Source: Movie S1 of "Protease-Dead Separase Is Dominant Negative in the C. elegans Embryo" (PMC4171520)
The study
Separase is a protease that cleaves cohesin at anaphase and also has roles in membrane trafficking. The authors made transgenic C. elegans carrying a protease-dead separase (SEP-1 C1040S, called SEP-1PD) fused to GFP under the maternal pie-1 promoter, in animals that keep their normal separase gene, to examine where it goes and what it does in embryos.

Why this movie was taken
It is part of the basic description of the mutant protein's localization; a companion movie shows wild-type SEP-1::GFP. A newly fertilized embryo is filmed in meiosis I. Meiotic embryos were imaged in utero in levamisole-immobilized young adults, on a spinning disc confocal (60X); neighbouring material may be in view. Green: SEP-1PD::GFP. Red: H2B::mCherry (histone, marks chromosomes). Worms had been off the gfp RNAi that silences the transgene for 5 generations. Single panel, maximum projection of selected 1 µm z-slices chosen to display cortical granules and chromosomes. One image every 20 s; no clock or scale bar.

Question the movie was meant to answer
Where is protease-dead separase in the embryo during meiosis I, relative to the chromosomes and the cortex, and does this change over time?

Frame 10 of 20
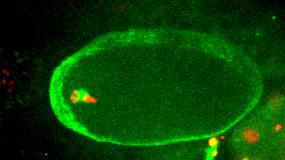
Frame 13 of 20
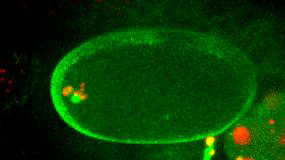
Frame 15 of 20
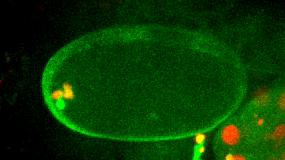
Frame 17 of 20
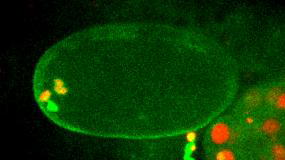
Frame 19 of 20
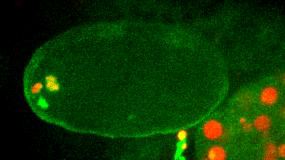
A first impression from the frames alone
SEP-1PD midzone material condenses, leaves the spindle axis and persists as a dense body with almost no H2B. Seen: the band between the chromosome sets (frames 8-10) condenses into a round body (frames 11-13). It slips to one side, becomes angular (frames 16-20) and stays very bright while the cortex fades. The wild-type companion, as recorded in the notes, shows only a narrow axial band. Inference: inactive separase may lock onto a midzone substrate or partner, so that the midzone collapses and detaches as a unit, removing the structure that would normally guide polar body cytokinesis. It could instead be a protein aggregate, or a normal midbody seen obliquely.

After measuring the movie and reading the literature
Mutant separase midzone slips sideways and persists
In the one filmed worm egg carrying a protease-dead separase, the bright mutant protein between the two separating chromosome sets packs into a dense lump, slips out of the line between them and stays bright for over three minutes, whereas in the one normal-separase film the same zone fades to a thin plane between the sets.

No test of mechanism is possible here: there is no microtubule or midzone marker, no depth, no FRAP and no level-matched wild type. The count is one mutant meiosis embryo (1 of 1) against one wild-type embryo (0 of 1).

During anaphase I of the worm egg, proteins left between the chromosome sets form a central spindle that normally flattens and is dismantled. Wild-type SEP-1::GFP in Movie S2 forms a band as wide as the chromosome plates (frames 10-14), then thins to a weak membrane plane while the outer set leaves the egg.

Protease-dead separase in Movie S1 behaves differently. The sets part at frames 7-9 with bright green between and to one side of them. By frames 11-13 it looks like a compact body with red at background. It lies mid-gap until frame 12, changes side between frames 10 and 11, and by frames 18-19 is 16 pixels from the axis and level with the outer set, when the sets are 16-19 pixels apart. Its signal stays near 220, partly clipped, while the cortex falls by about half and the cytoplasm by over a quarter. Its measured area does not shrink, so condensation is a visual judgement. Motion is relative to the chromosomes and frames run smoothly. Tilt alone would leave a body on the line between the sets.

Midzone origin is inferred from this continuity. That the midzone is unstable when separase is inactive is inferred from a close published case: with non-degradable securin the anaphase I central spindle moves away from the chromosomes, unlike in wild type. Persistent ring-complex material is also known when SUMO removal fails. Spindle turning combined with displacement, or an aggregate formed on the midzone, remain possible.

The reader's further idea, that the detached midzone deprives polar body cytokinesis of its guide, is not supported. S1 shows no clear extrusion, ending with one H2B mass. Yet mutant Movie S3 has extruded polar bodies with green bodies beside them, though not in every frame. Whether these are the same bodies later is untested. The wild-type S4 comparison is weak: my measurement covered only a few frames of the polar body, the rest was by eye, and one edge object cannot be judged.

The paper prints the early stage as Fig. 1D and reports strong accumulation at the 'base of the polar body'; it does not describe the departure or the lasting body. The 2017 paper on this mutant could not be opened. What remains is a single-embryo new case of a known kind.

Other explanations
1. Normal midbody/midzone seen obliquely, or spindle turning in projection (0.25). For: maximum projection; change of side at frames 10-11; midbody remnants beside polar bodies are normal in animals. Against: by frames 18-19 the body is 16 px to the side and level with the outer set, with the sets 16-19 px apart; a body on the line between the sets projects onto that line, so tilt alone does not do this. 0 of 1 wild type shows it.
2. Overexpression aggregate (0.25 as main nature; overlaps with the favoured view). For: compact, angular, saturated, persistent. Against: arises in place from the midzone band at the right stage. FRAP and level matching untested.
3. Polar body cytoplasm, cortex or filament remnant (0.05). Against: traced from between the chromosomes.
4. H2B-poor chromatin such as lagging chromosomes (0.04). Against: red 7-17.
5. Display scaling or splice (0.02). Against: other green structures fade in the same frames; motion smooth.

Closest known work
Nearest, opened (passages): PMC10760073, Securin Regulates the Spatiotemporal Dynamics of Separase. Same: meiosis I, central spindle moving away from chromosomes in late anaphase I, not in wild type, separase function blocked. Differs: non-degradable securin, not protease-dead separase; the passages read do not describe a dense lasting body or its fate. What is left as new: the same kind of departure with protease-dead separase itself (1 embryo) and the body's persistence.
PMC6138424, opened (passages): ring complexes normally flatten and vanish by late anaphase; after ulp-1 or bub-1 RNAi AIR-2/SUMO structures persist at the spindle centre and near the spindle into meiosis II. Differs: SUMO pathway, fixed cells.
PMC7760350, opened (passages): PB1 midbody remnant persists between polar bodies in ascidians. Differs: normal, other animals, not sideways.
PMC4171520: source, opened.
PMC5638362, Bai and Bembenek 2017, on protease-dead separase in chromosome segregation and RAB-11 trafficking: tried, not in the open collection; likeliest place for this exact case to be in print.
PMC5087666: abstract only, C. elegans midbodies are released and phagocytosed.

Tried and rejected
- Drift, splice and display scaling as causes: rejected.
- Brightness change of the body: not measurable, clipped.
- Area as evidence of condensation: came out against it or unusable.
- Midzone loss as cause of failed polar body guidance: not supported; S3 has extruded polar bodies with green bodies.
- S3 companion: by measurement, a green-only object adjoins the H2B of one mobile polar body in frames 17, 41, 42, 45, 46, and appears without H2B in plane in frames 22, 23, 40; in frames 20, 43 and 50 the H2B object is seen without a clear companion. The companion of the other polar body is dim, seen by eye only. Calling these objects polar bodies is from position.
- S4 negative is weak: my automated mask blanked the left area (x below 23, y from 80), so it tested properly only frames 5-8, and frame 14 in part (0 companions); frames 15-35 rest on selected frames viewed by eye, beside a bright neighbour that could hide one. A red and a green spot cut off at the left edge cannot be judged and might be a wild-type companion.
- S3 and S4 are single z planes, so companions can be missed.
- The green and yellow objects by the older neighbour embryo in S1 may be similar, but their identity is unknown and they are not counted.

